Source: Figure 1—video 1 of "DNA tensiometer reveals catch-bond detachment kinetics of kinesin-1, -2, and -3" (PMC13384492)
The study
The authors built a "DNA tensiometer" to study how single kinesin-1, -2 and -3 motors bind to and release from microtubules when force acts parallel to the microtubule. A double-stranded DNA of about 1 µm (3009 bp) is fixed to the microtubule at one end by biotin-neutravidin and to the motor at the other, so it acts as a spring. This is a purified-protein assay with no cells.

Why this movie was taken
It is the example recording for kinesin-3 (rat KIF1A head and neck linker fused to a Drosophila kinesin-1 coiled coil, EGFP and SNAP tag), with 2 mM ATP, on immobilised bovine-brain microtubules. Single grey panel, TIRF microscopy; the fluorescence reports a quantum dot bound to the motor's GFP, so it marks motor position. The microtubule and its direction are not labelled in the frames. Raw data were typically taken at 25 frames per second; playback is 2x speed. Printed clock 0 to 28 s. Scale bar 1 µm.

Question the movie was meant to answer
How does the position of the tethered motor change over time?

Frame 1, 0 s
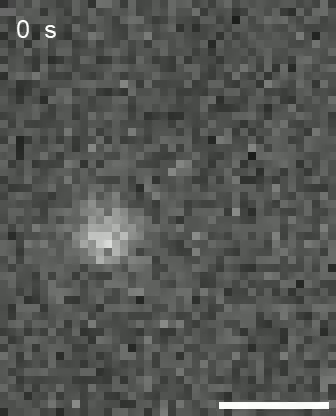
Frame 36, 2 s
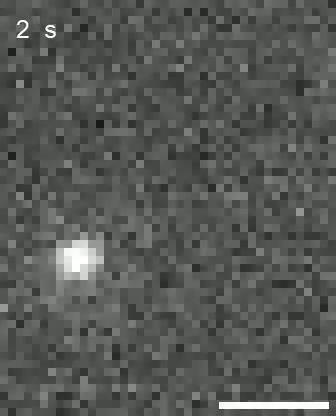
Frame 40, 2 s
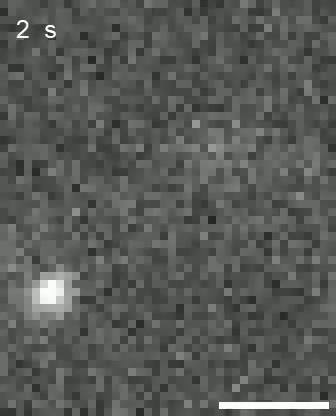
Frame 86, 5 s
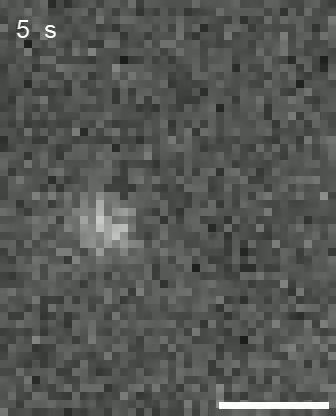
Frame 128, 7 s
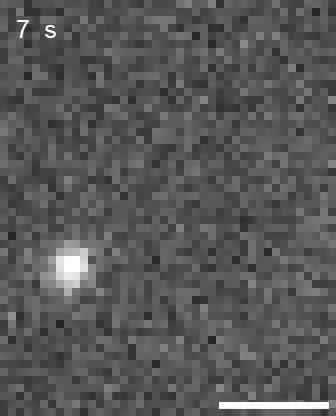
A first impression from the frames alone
The motor appears to detach more often on slack DNA than while stalled on stretched DNA. Seen: the four visits to the limit lasted about 2.5 s, under 0.3 s, about 5 s and about 3.4 s, roughly 11 s in total for four releases. Contacts short of the limit, tallied roughly from the notes, add up to about 9 s of attachment but about nine releases (first second, 6, 8, 17, 18, 19-20, 20, 26 and 28 s). That is near 1 per second on slack DNA and near 0.4 per second at the limit. Established: a simple slip bond should release faster under hindering load, and KIF1A is usually highly processive without load, so frequent release on slack DNA is unexpected. Inference: load parallel to the track may not weaken attachment and may prolong it, or newly landed motors may often be incompletely engaged and let go early. The second option would also make the survivors that reach the limit look long-lived. One molecule and 13 releases cannot separate these.

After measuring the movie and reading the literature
Kinesin-3 lets go more while walking than stalled
One DNA-tethered kinesin-3 motor let go nine times in about nine seconds short of full stretch and four times in about twelve seconds while held at full stretch; that gap is not significant in one molecule, and the authors already report the same difference from pooled recordings.

The motor is tied to its microtubule by a DNA spring. Bound, it is a sharp spot; free, it is a blur near the anchor. I tracked every distinct image. Only about 200 of 462 frames are distinct, so the movie samples at about 7 images per second and skips raw data.

The main limit comes first. This is one molecule, thirteen falls, and no other movie. The tally is right: four of thirteen falls came during 11.6 s at the end of the tether, nine during 9.4 s short of it (0.34 against 0.96 per second). The doubled P is 0.13. I moved the boundary between "slack" and "limit" through six values: the direction held at all six, with doubled P from 0.13 to 0.45, and the reader's boundary is the most favourable. Leaving out the longest stall, or short contacts, also weakens it.

"Slack" is wrong for some falls. The paper plots what is evidently this molecule at higher sampling. There, falls at 19.5 and 20.4 s start near 900 and 880 nm, where the DNA should pull with about 1.5-2 pN. Counting them as loaded leaves 0.75 against 0.52 falls per second, doubled P 0.69. Another fall followed a 1.7 s motionless hold at 579 nm, perhaps an obstacle, which I could not test. Two dips during the stalls are slips by the paper's 60 nm rule; counting them gives a mean stall of 1.94 s, close to the paper's 1.90 s.

The reader offered two explanations. Badly engaged new landings predict early falls, but only two of eight ramp falls came in the first 0.3 s. That gives no support, although contacts under about 0.14 s are invisible. The other, that force along the track does not weaken the grip and may lengthen it, is the authors' conclusion from pooled data: 0.75 s on ramps, 1.90 s at stall, 2.76 s unloaded, with stall still longer after correction for missed slips. Against unloaded runs, stalls are shorter, so the lengthening is relative to ramps. They propose that long unloaded runs are short runs joined by loosely held diffusion and build this into their model. The movie tests neither force as cause nor that mechanism. An earlier trap study also found longer KIF1A attachment under parallel force.

This is a single-molecule glimpse, too small to stand alone, of a result that the paper states in a figure title. Nothing in the claim is new.

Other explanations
1. Chance in one molecule (about 15% as the whole account of this movie). For: doubled P 0.13-0.69. Against: same direction as pooled data.
2. Newly landed, incompletely engaged motors let go early and long-lived survivors reach stall (about 10% as a contributor). Test run: 2 of 8 ramp falls came in the first 0.3 s (0.54/s), 6 of 8 later (1.52/s); P of so few or fewer early falls 0.17. It came out against the rival. Caveat: contacts under about 0.14 s are missed or lost in the blur, so very brief failures are untested.
3. Falls concentrate as tension rises near full stretch, before stall. For: two falls near 880-900 nm. Against as a full account: four stays at greater stretch total 11.64 s. Not excluded as a part.
4. Obstacle or tether snag during the 1.7 s hold at 579 nm: likely for that single hold, not tested (inference). The paper notes pauses in the motile segments. Excluding it does not change direction.
5. Movie or tracking artefact: repeats and skipped raw images are real and hide peaks and slips, which mislabels some falls as slack. They do not create the falls, which also appear in the published trace. Dimming is unlikely: attached spot amplitude stays near 190 to the end.

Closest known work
PMC13384492 (source, opened): nearest. Same motor, assay and ramp-against-stall comparison, pooled, with censoring and missed slips handled. Nothing in the first reader's claim is left as new.
PMC9926277 (opened, passages only): KIF1A in optical traps. Same: force parallel to the track (three-bead) gives longer attachment than the single-bead geometry, and re-engagement is fast. Differs: no ramp-against-stall comparison in the passages read; under load KIF1A's median attachment is over 10-fold shorter than KIF5B's.
Abstract only: PMC7844421 (KIF1A stalls near 3 pN but more often detaches at lower force and quickly rebinds; single-bead type trap by inference); PMC9871336 (K-loop charge and superprocessivity); PMC13016605 (KIF1A stall force with a DNA-origami nanospring).

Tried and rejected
Four spot thresholds; six slack/limit boundaries; leaving out the longest stall; dropping contacts of 0.3 s or less, and the 0.43 s contact as well, one-sided P 0.14-0.21; counting slips and reclassifying falls from the published trace; early-against-late ramp hazard at three cuts. None gives a firm result against chance except the looser one-sided P 0.03-0.04 at two of the four spot thresholds, and 0.03 at the third hazard cut; neither is relied on. The other kinesin-3 traces could not be digitised: the sandbox holds only the movie frames.

